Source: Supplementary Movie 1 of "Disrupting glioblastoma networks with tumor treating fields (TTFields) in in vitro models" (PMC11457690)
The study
The authors grow patient-derived human glioblastoma cells in culture, where they form networks joined by thin membrane protrusions called tumor microtubes. They expose them to Tumor Treating Fields (TTFields), low-intensity alternating electric fields modelled with the Inovitro devices, and examine cell morphology and calcium signalling.

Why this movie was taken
It compares calcium signals in S24 cells in a two-dimensional monoculture on Matrigel. Left: untreated control. Right: a biologically identical sample after 24 h of TTFields in the Inovitro Live device (200 kHz is the study's standard; the available caption text does not state the frequency). Cells are loaded with the calcium dye Rhod-2AM (brighter when calcium rises) and imaged by confocal microscopy at 37 °C. The methods give 1.52 s per frame for 10 min; the opening title card says 10 minute recordings at 20x playback. Title or blank frames are not data. No scale is known.

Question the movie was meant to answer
How do calcium signals in individual cells and across the culture compare between the untreated and TTFields-exposed samples?

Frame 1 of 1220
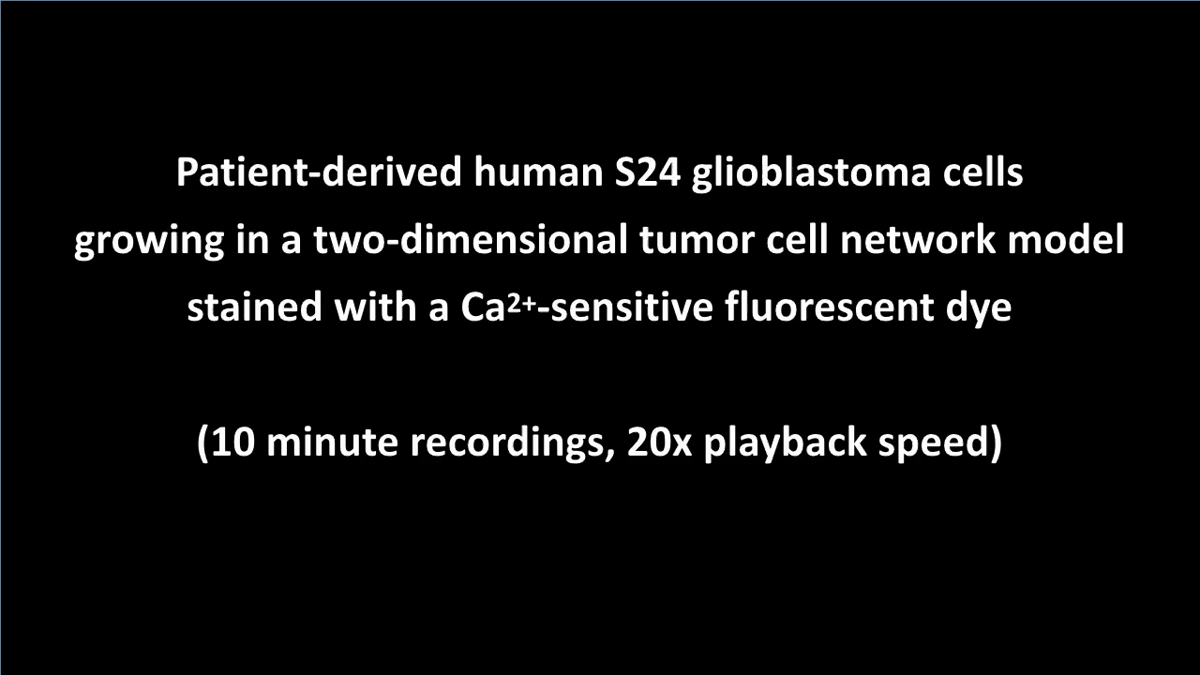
S24 glioblastoma cells, taken from a patient and grown as a flat monoculture on Matrigel, extend tumor microtubes, thin membrane protrusions that join them into a network. In other work on glioblastoma, gap junctions (largely connexin 43) couple such cells, so calcium rises can spread between neighbours, and a small subset of rhythmically active cells, using the calcium-activated potassium channel KCa3.1, helps drive network activity and growth. A single transient typically combines IP3-triggered release from the endoplasmic reticulum with entry across the plasma membrane; pumps then restore the low resting level. Rhod-2 AM brightens as calcium rises, although its positive charge can also draw it into mitochondria, so its signal need not be purely cytosolic.

The experiment asks whether 24 h of TTFields alters how often individual cells fire and how far neighbouring cells fire together. Fields could act on membrane channels, calcium stores, the cytoskeleton that supports microtubes, or simply cell health; calcium imaging alone will not separate these.

The cells' state is still unknown, because this frame is only a title card naming the S24 network model and the calcium dye. It shows no cells, so neither baseline activity nor any treatment difference can be judged yet.

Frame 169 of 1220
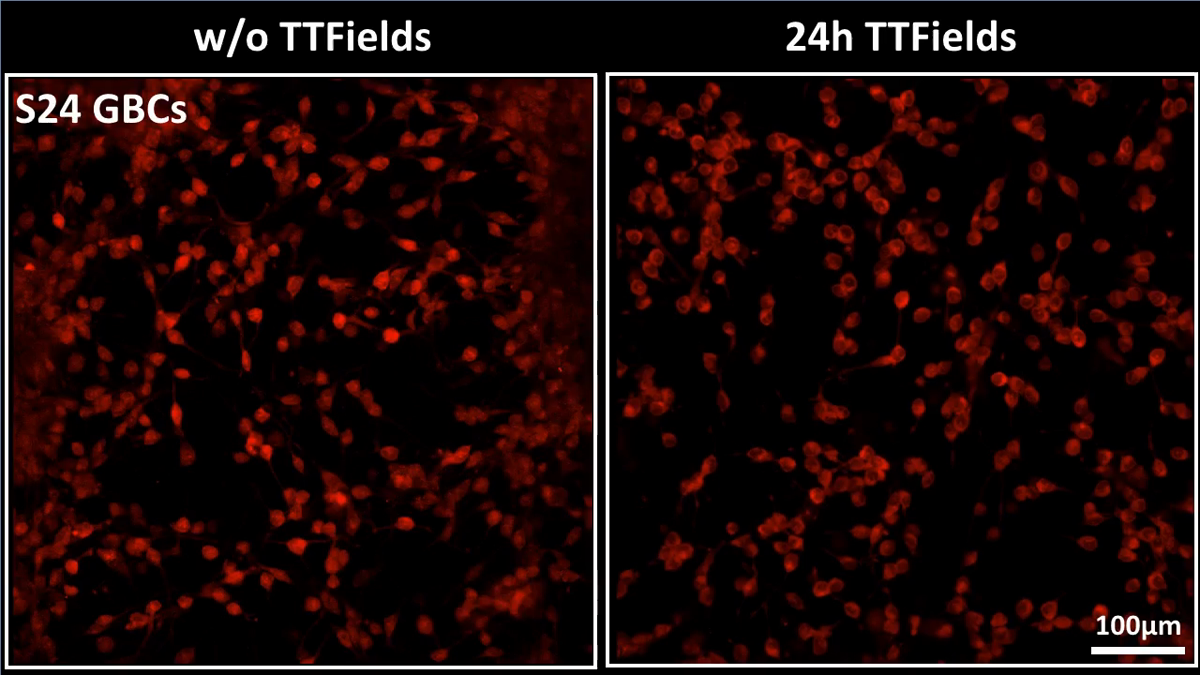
Both S24 cultures are dense and connected at the start, but the untreated cells show more tapering processes while the TTFields-exposed cells more often show a ring of dye. Many control cells are spindle-shaped, with thin processes crossing the gaps between clusters, and Rhod-2 fills their bodies fairly evenly. After 24 h of TTFields many cells look compact and carry dye around a dimmer centre. Separable cell bodies are nonetheless much alike, about 16 to 17 µm across and elongated about 1.4-fold in both samples, so rounding of the cell body is not a clear treatment difference. Connections persist too: one treated cell sends a thin process to a neighbour and a longer one outward, and several others taper.

Fewer visible processes could reflect altered actin, microtubules or adhesion, or simply a different field and focal depth. The dim centre is probably the nucleus, with dye concentrated in surrounding cytoplasm or mitochondria.

The brighter control cells may be mid-transient, but a single data frame cannot separate this from uneven loading. Firing rate and coupling therefore remain unjudged, and crowded, blurred control edges complicate comparing networks.

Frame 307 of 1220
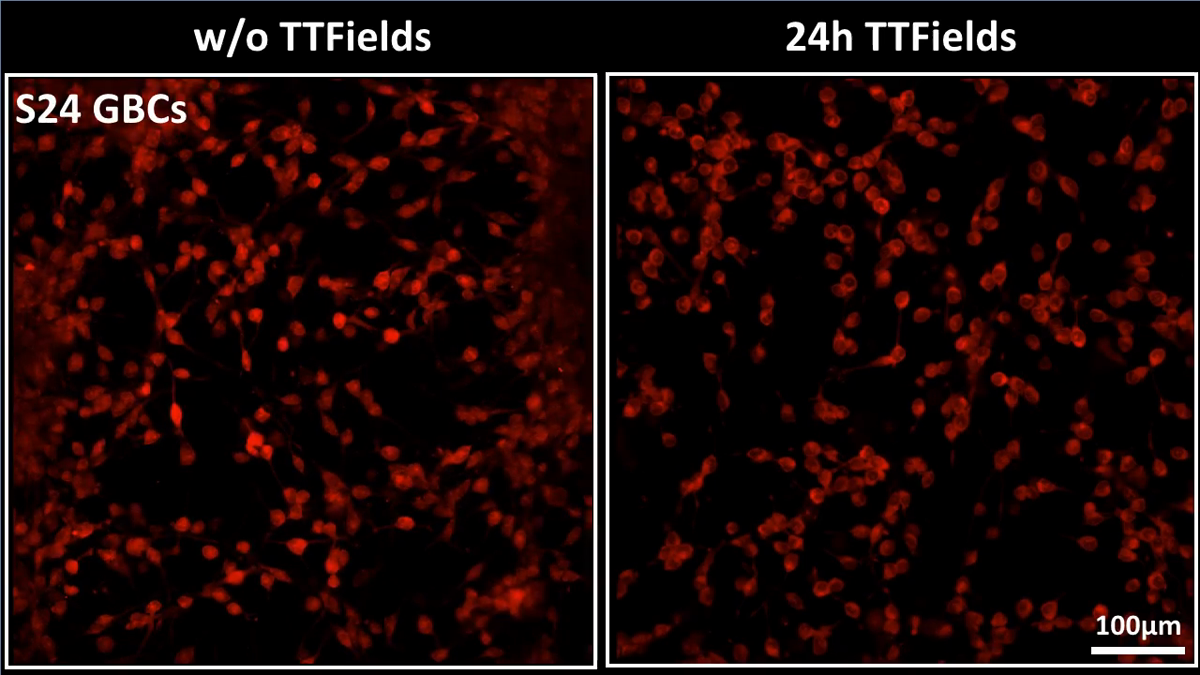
The untreated S24 cells fire far more often than the TTFields-exposed cells, but both cultures are active. In the first minute and a half about a third of control cells (114 of 345) raise calcium by at least a fifth above their own baseline, against about a tenth of treated cells (27 of 284). A large control cell in the lower culture, right of centre, jumps to a high level, holds it for about half a minute and is back down by now, whereas most rises pass in roughly 10 s. The spindle-shaped cell with a long process is at its peak now, and a small cluster beside it brightens more than once. Rise and recovery within the same cell fit calcium release or entry followed by pump clearance, which uneven dye loading cannot explain. Other cells stay bright throughout, so loading or sustained high calcium remains possible for them.

The control activity looks asynchronous, with no wave crossing the network. The treated cells that fire also rise and recover, so their stores, entry pathways and pumps still work; what differs is mainly how many of them fire. TTFields may have lowered excitability, but poorer health could do the same.

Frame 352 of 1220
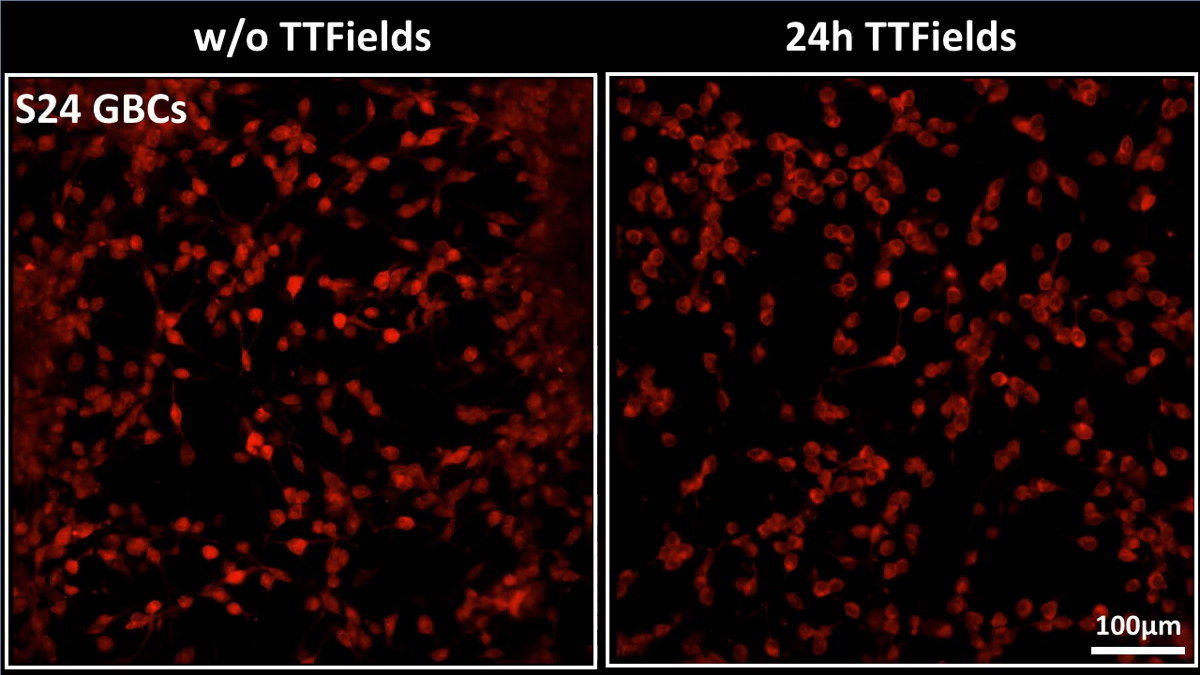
Different untreated S24 cells take over the firing, so activity stays patchy and asynchronous. About 65 control cells peak within this half minute. The spindle-shaped cell with the long process has fallen back, consistent with pumps clearing its earlier rise. A rounded cell in the upper culture flares and recovers within about 10 s, while one near the centre is close to its peak now; it also fired early in the recording, an early hint that single cells repeat. The pair-like cluster below remains bright, suggesting sustained calcium elevation or heavy dye loading.

The TTFields-exposed culture is plainly not silent: about 20 scattered cells, including one near its centre, peak in the same half minute. In the few ring-patterned cells that fire, the dim centre brightens more than the rim and the ring partly fills, as expected if calcium reaches the nucleus or if out-of-focus cytoplasm adds light. Treated cells can therefore still raise and report calcium, and the likelier difference is fewer active cells rather than loss of signalling or of dye responsiveness.

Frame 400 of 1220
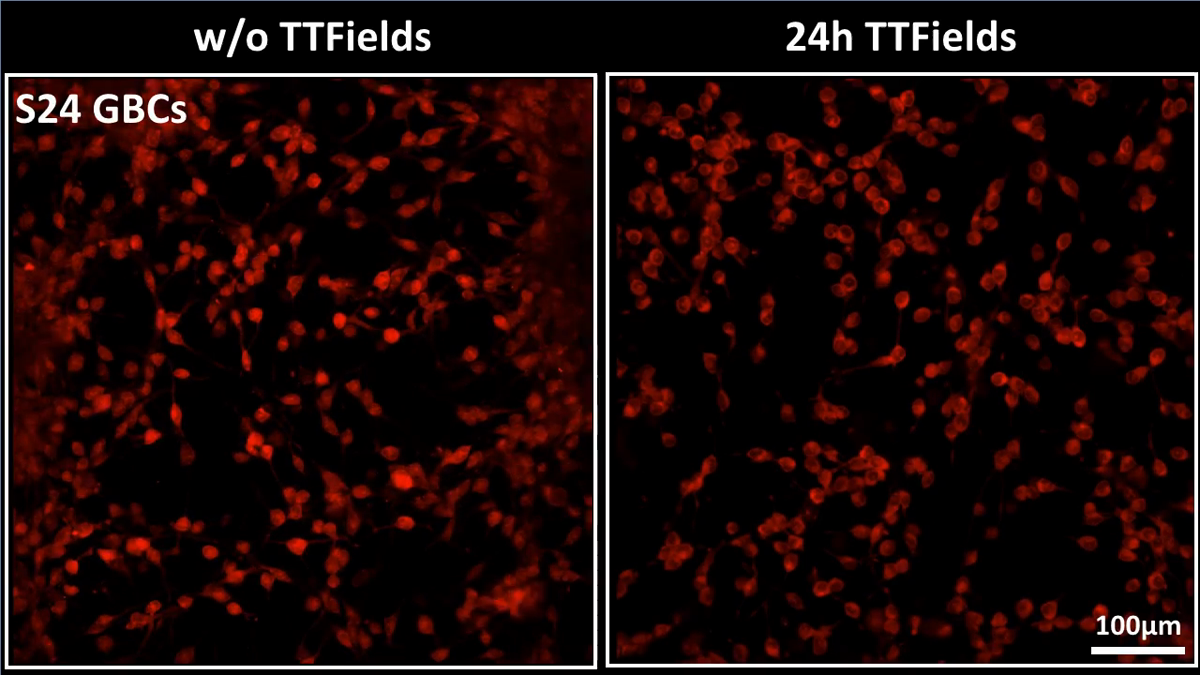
A cluster at the crowded side margin of the untreated S24 culture now fires as one patch, the first clear local group event. Several touching cells brighten within about 2 s and fade within a few seconds, and other cells nearby then flare one after another over the next 10 s. So abrupt a joint rise points to a shared trigger, probably gap-junction coupling or a pulse of extracellular ATP, but it is too fast here to show where it began. It stays local.

Elsewhere firing remains scattered. The cell near the centre is back to its resting level. The large cell in the lower culture, which held a plateau earlier, has jumped up again and is still bright, so a long plateau seems to be its own way of firing, with calcium entry or release keeping pace with the pumps.

In the TTFields-exposed culture the cell near the centre and others have recovered, and about 14 new cells peak at scattered places, against about 72 in the control. Treated cells thus still start new transients and clear them, but without any comparable patch. The contrast remains one of sparser firing.

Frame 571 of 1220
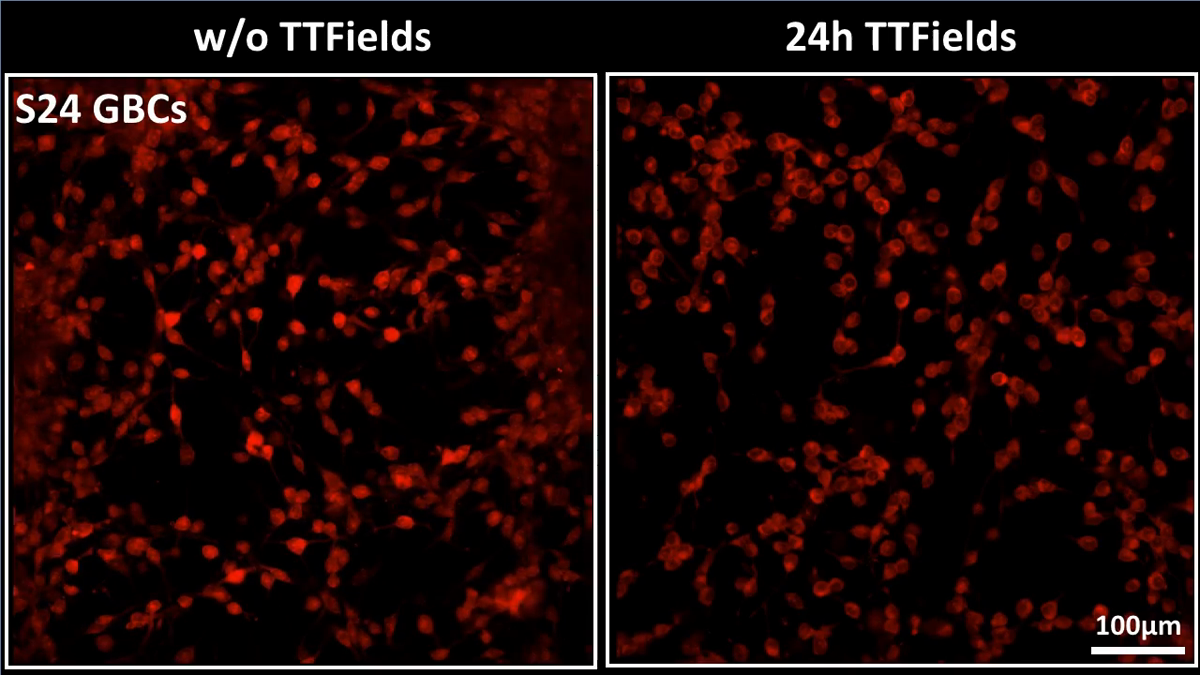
Many untreated S24 cells now fire repeatedly, which points to intrinsic calcium oscillation more than to one-off rises. Over a third of them (140 of 345) have peaked at least twice and 74 at least three times. The branched cell whose processes reach toward its neighbours is at its fourth peak, about a minute after the last. The large cell in the lower culture has just held its third plateau, again about half a minute long, and is falling. Store release, pump clearance and refilling through store-operated entry can sustain such cycles, and in glioblastoma models KCa3.1 shapes them by hyperpolarising the membrane and favouring calcium entry (PMC6213908). A pattern that recurs in one cell, brief spikes in one and plateaus in another, suggests that each cell sets its own time course.

Two control cells near the centre, about 100 µm apart, peak together now while their immediate neighbours stay dim, so coupling is not recruiting whole neighbourhoods.

Some TTFields-exposed cells repeat as well, but far fewer: 27 of 284 have peaked twice, typically after a longer wait. The oscillator therefore survives in a minority of treated cells, which argues against a complete block of store release or entry.

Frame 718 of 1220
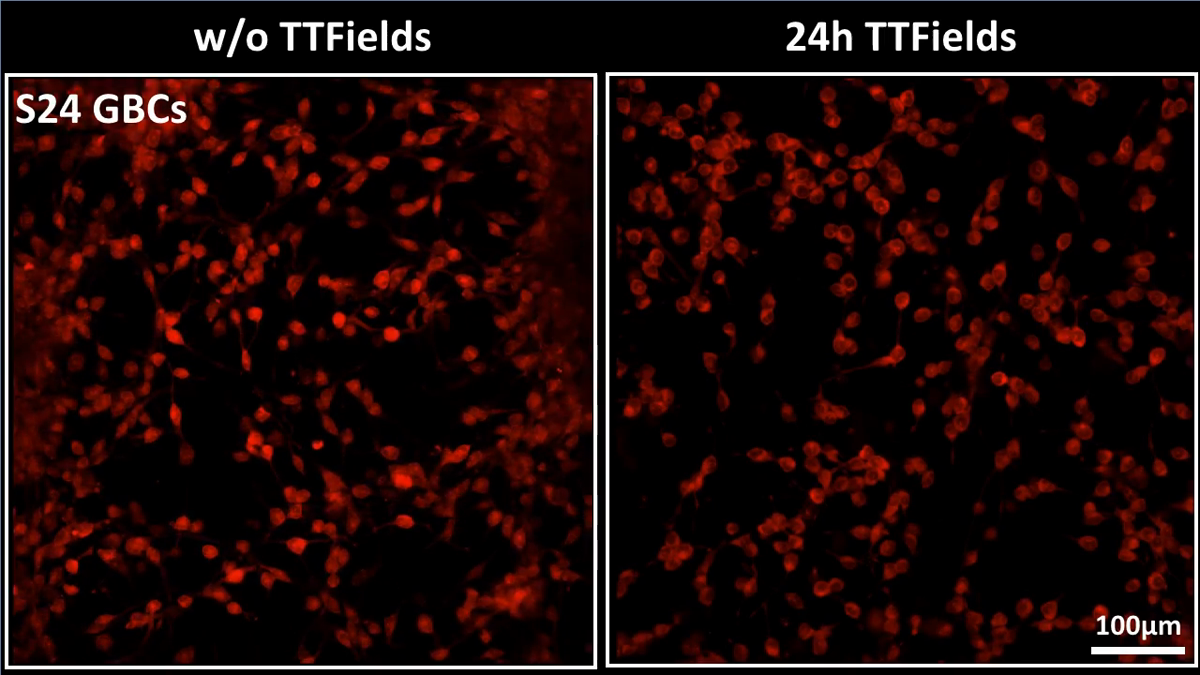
Untreated S24 cells keep oscillating, and a broad patch in the lower culture near the margin now fires as a group. About 45 of some 70 cells there peak within roughly 26 s, two to ten times the usual number, and the patch has fallen quiet by now. The density of peaks exceeds what independent cells would produce, so gap-junction coupling or a shared signal such as ATP is likely. The cells start over about 10 s in mixed order, so no clear front or direction appears, and most of the culture does not join in. One of the two cells near the centre dims, peaks again and recovers. The large cell in the lower culture enters another plateau, this time nearly 50 s long, and is still high.

In the TTFields-exposed culture about 56 cells peak at scattered times. One rounded cell flares by about half and recovers over some 30 s, while the cell joined to it by a thin process shows no rise, although another cell close by flares about 20 s later. A visible connection thus does not ensure shared firing here. The strong, readable transient also shows that poor dye responsiveness cannot explain all of the treated quiet.

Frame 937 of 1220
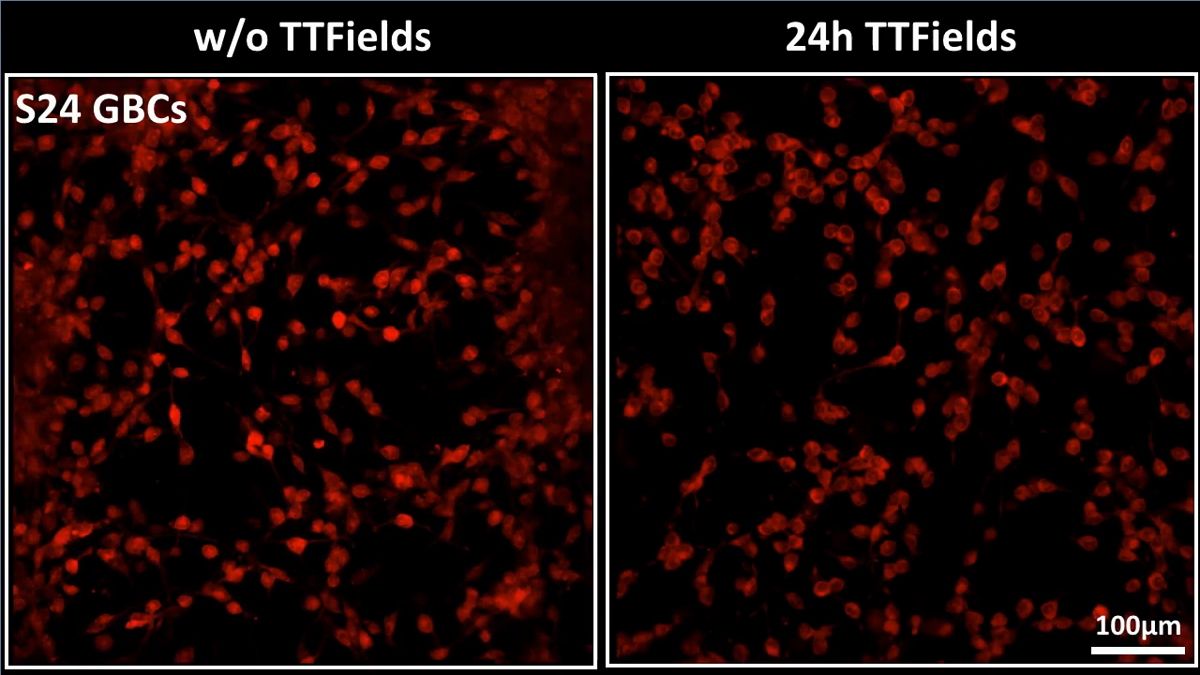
The sharpest group event of the recording strikes the untreated S24 culture soon after the last note. At the crowded upper margin about a dozen cells within roughly 80 µm brighten together within about 6 s, the lit area widening over one or two images, and most have dimmed seconds later. Cells standing slightly apart from the mass join, so this is not just glare from one bright cell. Such a burst fits a very fast intercellular calcium wave or a local release of ATP; in astrocyte cultures, waves carried by gap junctions spread at about 20 µm/s (PMC5640625), fast enough to cross this patch within a few images. The order of the cells does not follow distance, so the route remains open, and the burst stops well short of the whole culture.

Individual oscillators carry on around it. The large cell drops, holds another plateau and is rising again now; the branched cell peaks again, and the spindle-shaped cell is bright once more.

TTFields-exposed cells show no comparable burst, but they are not idle: 68 of 284 peak in this interval, many for a second or third time. Their scattered, repeated rises suggest that the single-cell oscillator persists where local recruitment is not seen.

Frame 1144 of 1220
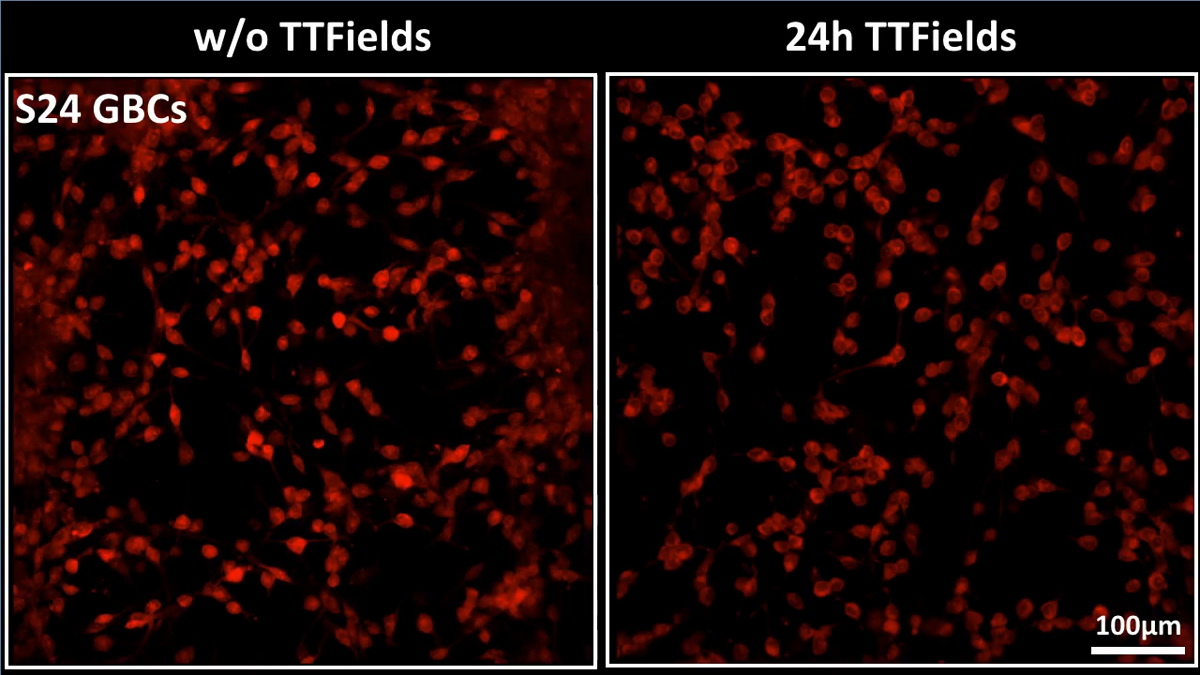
Untreated S24 cells keep firing until the images stop changing, shortly after frame 1093, when the ten minutes of recording are over. The last picture is then held, so every cell that looks steadily bright from there on is simply frozen and not in a calcium plateau. Up to that point nothing is running down: 162 of 345 control cells peak in this last stretch. The large cell in the lower culture completes one plateau and begins another, its seventh, and one of the two cells near the centre flares again. Its plateaus recur about every minute and a half, whatever its neighbours do, which favours a cycle of release, entry and clearance of its own. Scattered rises dominate, without another burst as sharp as the earlier ones at the margins.

TTFields-exposed cells also fire to the end, with 60 of 284 peaking. Several have now kept time through the whole recording; one peaks six times at steady intervals of about 100 to 115 s. Treatment has therefore left slow but regular oscillators in place. The activity supports sparser firing with less local recruitment after treatment, but cannot separate lost coupling, reduced excitability and poorer cell health.

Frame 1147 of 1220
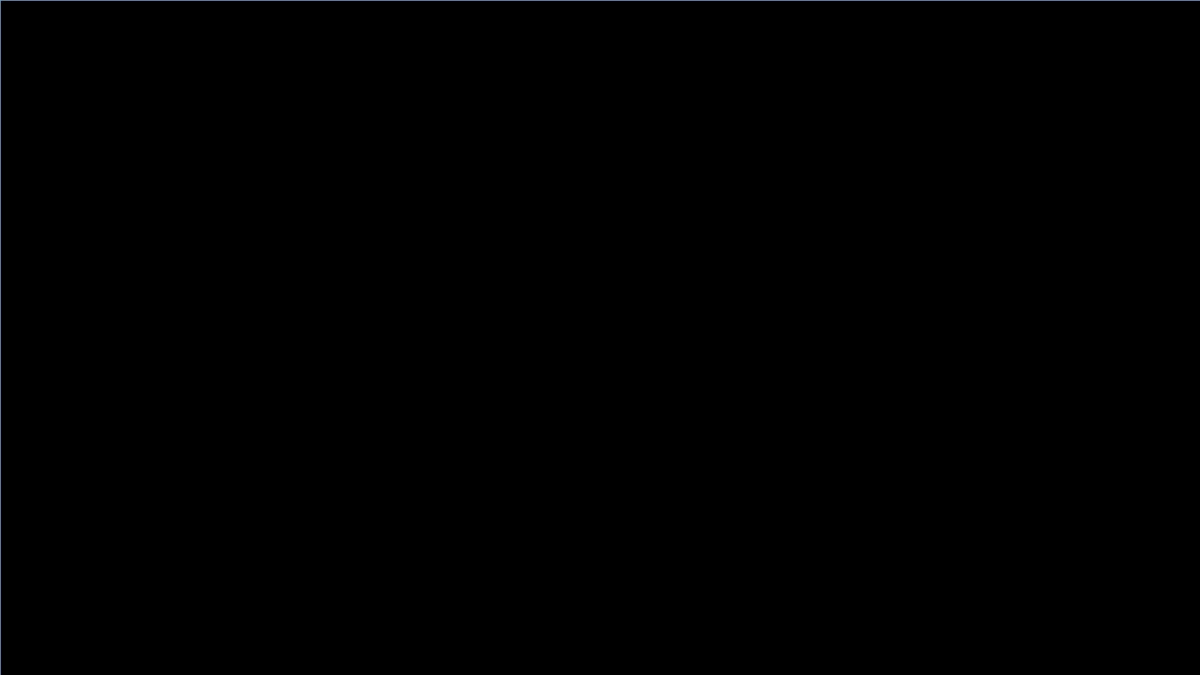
The S24 cells' calcium activity cannot be followed any further, because the recording has ended and this frame is blank. Both cultures vanish together, dye, labels and scale bar alike, so the darkness reports no calcium collapse, dye loss or cell death in either sample.

The last changing images therefore stand. Untreated cells were still firing repeatedly when the data stopped, so nothing suggests their oscillations were running down. A smaller set of TTFields-exposed cells was also still oscillating, more slowly. The large control cell and others caught in mid-rise have an unknown recovery time, because the picture was held before they could fall.

The movie supports less frequent firing in the treated sample, together with an absence of the local group bursts seen in the control. With one field per condition and no pre-treatment recording of the same cells, it cannot show how consistent that difference is, and sparse firing alone would make group events harder to see. Testing gap-junction coupling, store release and viability separately would be needed to find the cause.

